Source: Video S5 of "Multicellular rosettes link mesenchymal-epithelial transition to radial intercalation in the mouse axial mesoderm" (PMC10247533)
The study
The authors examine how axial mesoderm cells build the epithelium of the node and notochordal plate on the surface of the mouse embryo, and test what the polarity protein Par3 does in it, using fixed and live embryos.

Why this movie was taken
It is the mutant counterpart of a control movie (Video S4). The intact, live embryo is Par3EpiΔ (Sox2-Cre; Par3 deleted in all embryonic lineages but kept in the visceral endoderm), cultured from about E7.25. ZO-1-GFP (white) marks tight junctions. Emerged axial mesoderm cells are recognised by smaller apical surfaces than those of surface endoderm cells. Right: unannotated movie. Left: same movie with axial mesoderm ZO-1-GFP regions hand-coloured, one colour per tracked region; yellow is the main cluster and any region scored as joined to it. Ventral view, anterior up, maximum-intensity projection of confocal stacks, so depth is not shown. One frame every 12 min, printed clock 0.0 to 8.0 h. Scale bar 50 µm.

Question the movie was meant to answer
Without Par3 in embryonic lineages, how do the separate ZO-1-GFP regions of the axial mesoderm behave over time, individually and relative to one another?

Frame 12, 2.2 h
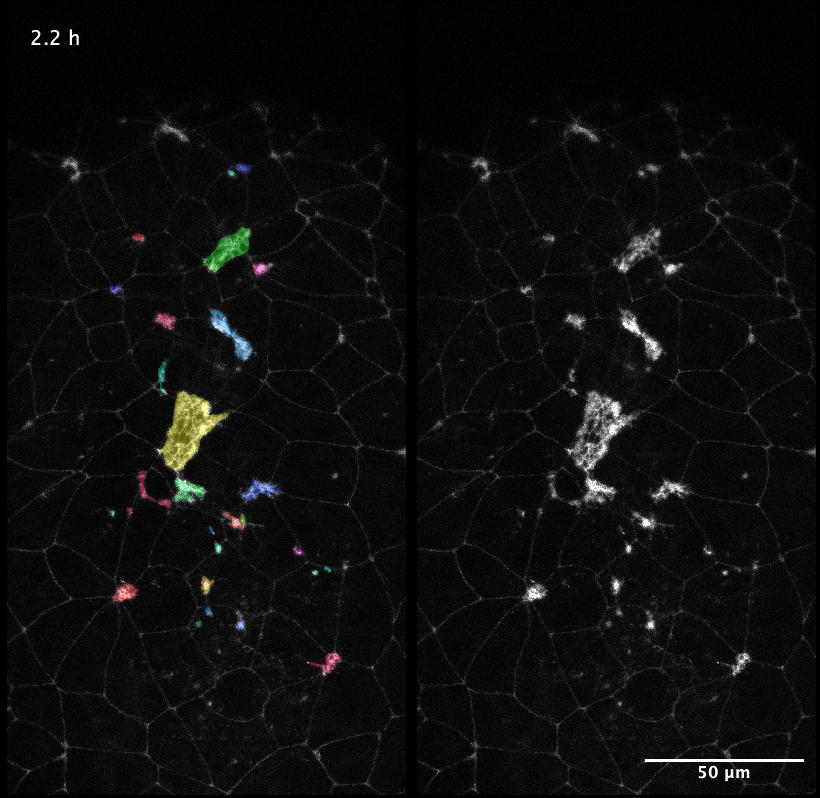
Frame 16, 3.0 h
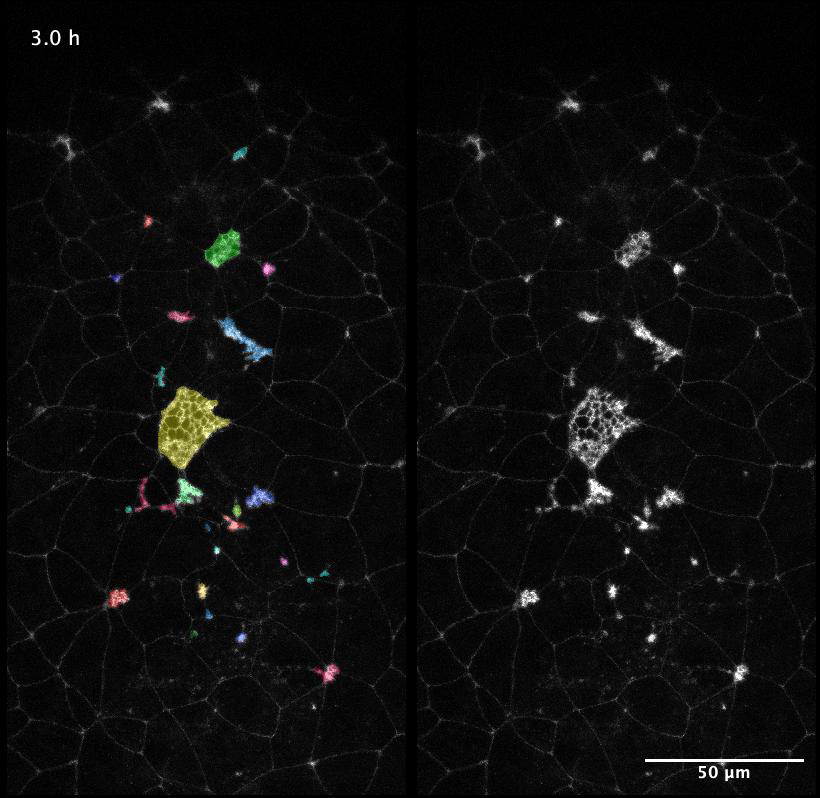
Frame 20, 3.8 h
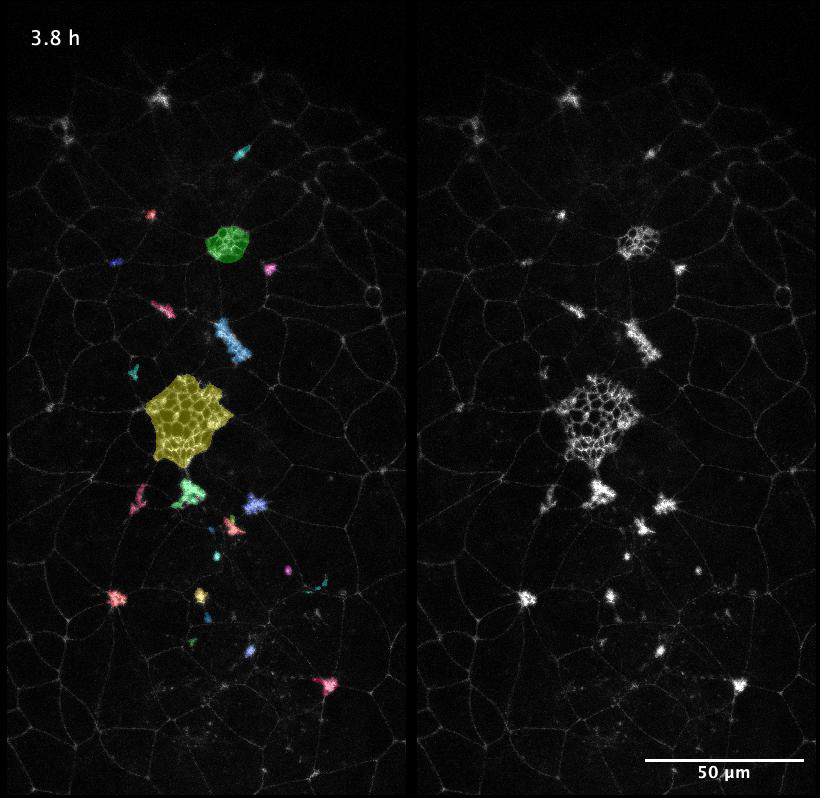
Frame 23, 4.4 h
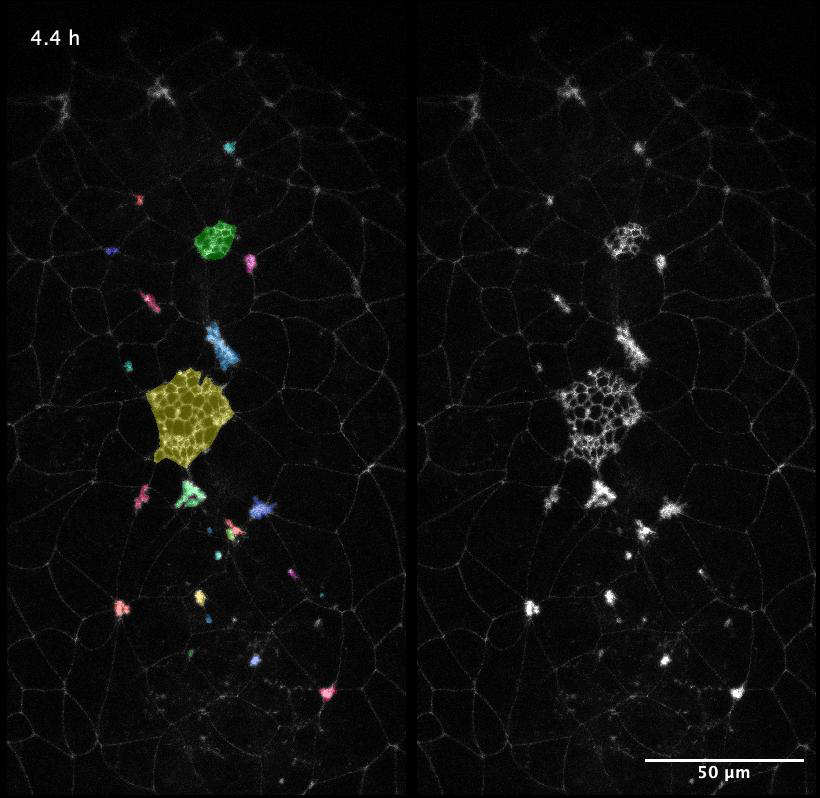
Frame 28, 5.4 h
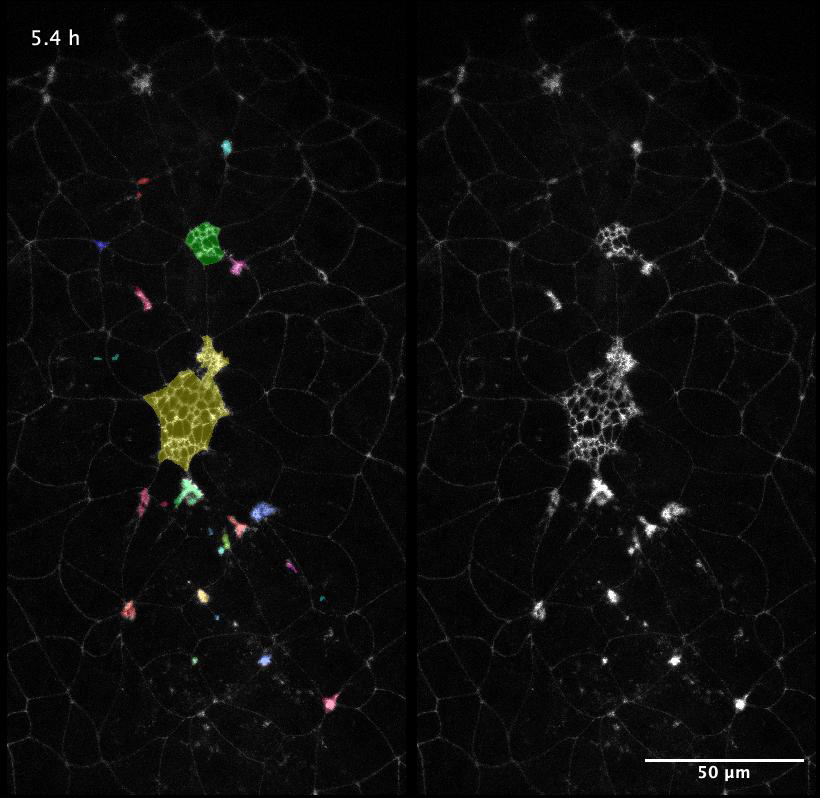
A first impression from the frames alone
Joining may be limited by removal of an endoderm border, not by mesoderm junction assembly. Seen: from about 2.2 h the two islands sit at opposite ends of one very short ZO-1 strand for more than four hours before being scored as joined at 6.8 h. Late frames show a dark, rounded endoderm-like domain bulging in on each side of the neck. Inference: the strand may be an ordinary border shared by the two flanking endoderm cells, so union would require that border to shrink to nothing, as in a neighbour exchange, followed by parting of the endoderm cells. The delay would then lie in endoderm rearrangement or in the mesoderm's ability to displace endoderm. This matters because visceral endoderm keeps Par3 in this genotype. The alternative is that the strand is a thin mesoderm process.

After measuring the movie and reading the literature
Thin strand between two mutant islands before joining
In one Par3-mutant mouse embryo, two patches of forming node tissue stay linked by one thin strand for hours; the strand first lengthens and shortens only near the end, and the movie cannot show whether neighbouring surface (endoderm) cells hold the patches apart.

What cannot be tested comes first: who shares this strand, and whether an endoderm border delays joining. The movie is a single-channel projection of one mutant embryo, with no lineage label, depth or perturbation, and no second mutant movie is available.

What is seen is one thin ZO-1 strand linking the main axial mesoderm cluster to a small branched patch, with dark surface-cell-like domains on both sides. It is clear by 0.8 h, earlier than reported. It does not simply shrink. It measures about 3.5 um at 2.2 h, 6.6 um by 4-5 h, 4.4 um when coloured joined at 6.8 h, and about 1-3 um after 7.6 h. Lengthening then shortening holds at nine of nine thresholds on this one strand, though absolute lengths vary. During lengthening the cluster's rear draws into a tapered tail of small cells. No measured property steps at the scored joining, and labels on one neighbouring pair flicker, so the four-hour 'delay' depends partly on scoring.

Brightness is divided evidence. The strand's median signal is about three times that of ordinary endoderm borders, but blur from the islands inflates it. Its dimmest row equals a median endoderm border at 4.2 and 4.8 h, which counts against mesoderm along the whole strand.

I examined one joining in each of two control movies. In S3, coloured endoderm lies between two clusters; an unemerged mesoderm process crosses it at 5.2-5.6 h, and by 5.8 h the path is coloured emerged with endoderm on both sides. In S4, strands become chains of mesoderm cells around a trapped surface cell, but are wider than the mutant strand. So a mesoderm link appears without prior border loss in two of two, while endoderm had to part in one of two. Video S1 shows endoderm opening over emerging cells. The mutant's other joining had no long-lived strand.

The paper reports reduced coalescence, delayed emergence, poor apical expansion, subsurface joining in a control (Fig. S6E), endoderm deformation followed by gaps, and predicts junction remodelling. It does not describe this strand. Xenopus skin cells likewise remodel overlying junctions before inserting.

I favour a slowly expanding mesoderm bridge along an endoderm seam (0.45, inferred), with a mixed border-plus-mesoderm strand close behind (0.3). A border that limits joining (about 0.2 as a rival) keeps late shortening and the border-like dim point in its favour; that it sets the time of joining I put at 0.15. A lineage label with depth, and cutting the strand, would decide it.

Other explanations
1. First reader's model: an ordinary endoderm-endoderm border whose shrinkage limits joining. About 0.2. For: dark lobes on both sides; dimmest row equal to ordinary borders at two times; late shortening from 4.4 to about 1-3 um; endoderm parting in 1 of 2 control joinings. Against: length nearly doubles over 2.2-5.0 h; scored joining comes before the final shortening; in 2 of 2 control joinings examined a mesoderm link appears without prior shrinkage of a border to zero. Whether shrinkage LIMITS the timing is untested by any movie here.
2. Mixed: endoderm border in the middle few micrometres, invaded by mesoderm from the cluster tip. About 0.3. For: dim middle with bright tapered ends, and the two border-like minima. Against: blur and 12-min sampling prevent separating it from a continuous thin mesoderm process.
3. Scoring threshold: explains why 6.8 h is not a sharp event (no step at frame 35; flickering labels on 1 nearby pair), not the late shortening. Compatible with all the above.
4. Projection tilt or focus alone: about 0.05. In-plane drift is cancelled because length is measured between the islands; a tilt contribution was not tested.

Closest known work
Nearest: PMC10247533 (source, opened by passages and two figures). Same: tissue, mutant, coalescence defect, subsurface joining in a control, endoderm displacement, predicted junction remodelling. Left as new: only the length history of one strand in one embryo, and that no measured step accompanies its scored joining. PMC12274442 (opened by passages): Xenopus multiciliated cells remodel overlying junctions into high-order vertices before inserting. Same: intercalating cells open an overlying epithelium. Differs: single cells, not two islands joining. PMC10317055, in its reference list, could not be opened. Other hits were seen as titles and abstract openings only.

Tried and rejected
A path-based dim-gap count drifted into the cluster interior and was replaced by row-by-row width. One script failed on an empty ridge set and was rewritten. Transverse profiles did not resolve one line from two, so the two-line look is by eye. The S4 strand trace loses the strand after about frame 9; later values not used. Absolute brightness was not compared between movies because display scaling is unknown. Colour-change time was rejected as a sharp joining time. Other joinings in S4 were not examined one by one, so no control delay distribution was obtained. Cell identity of the strand cannot be tested here.

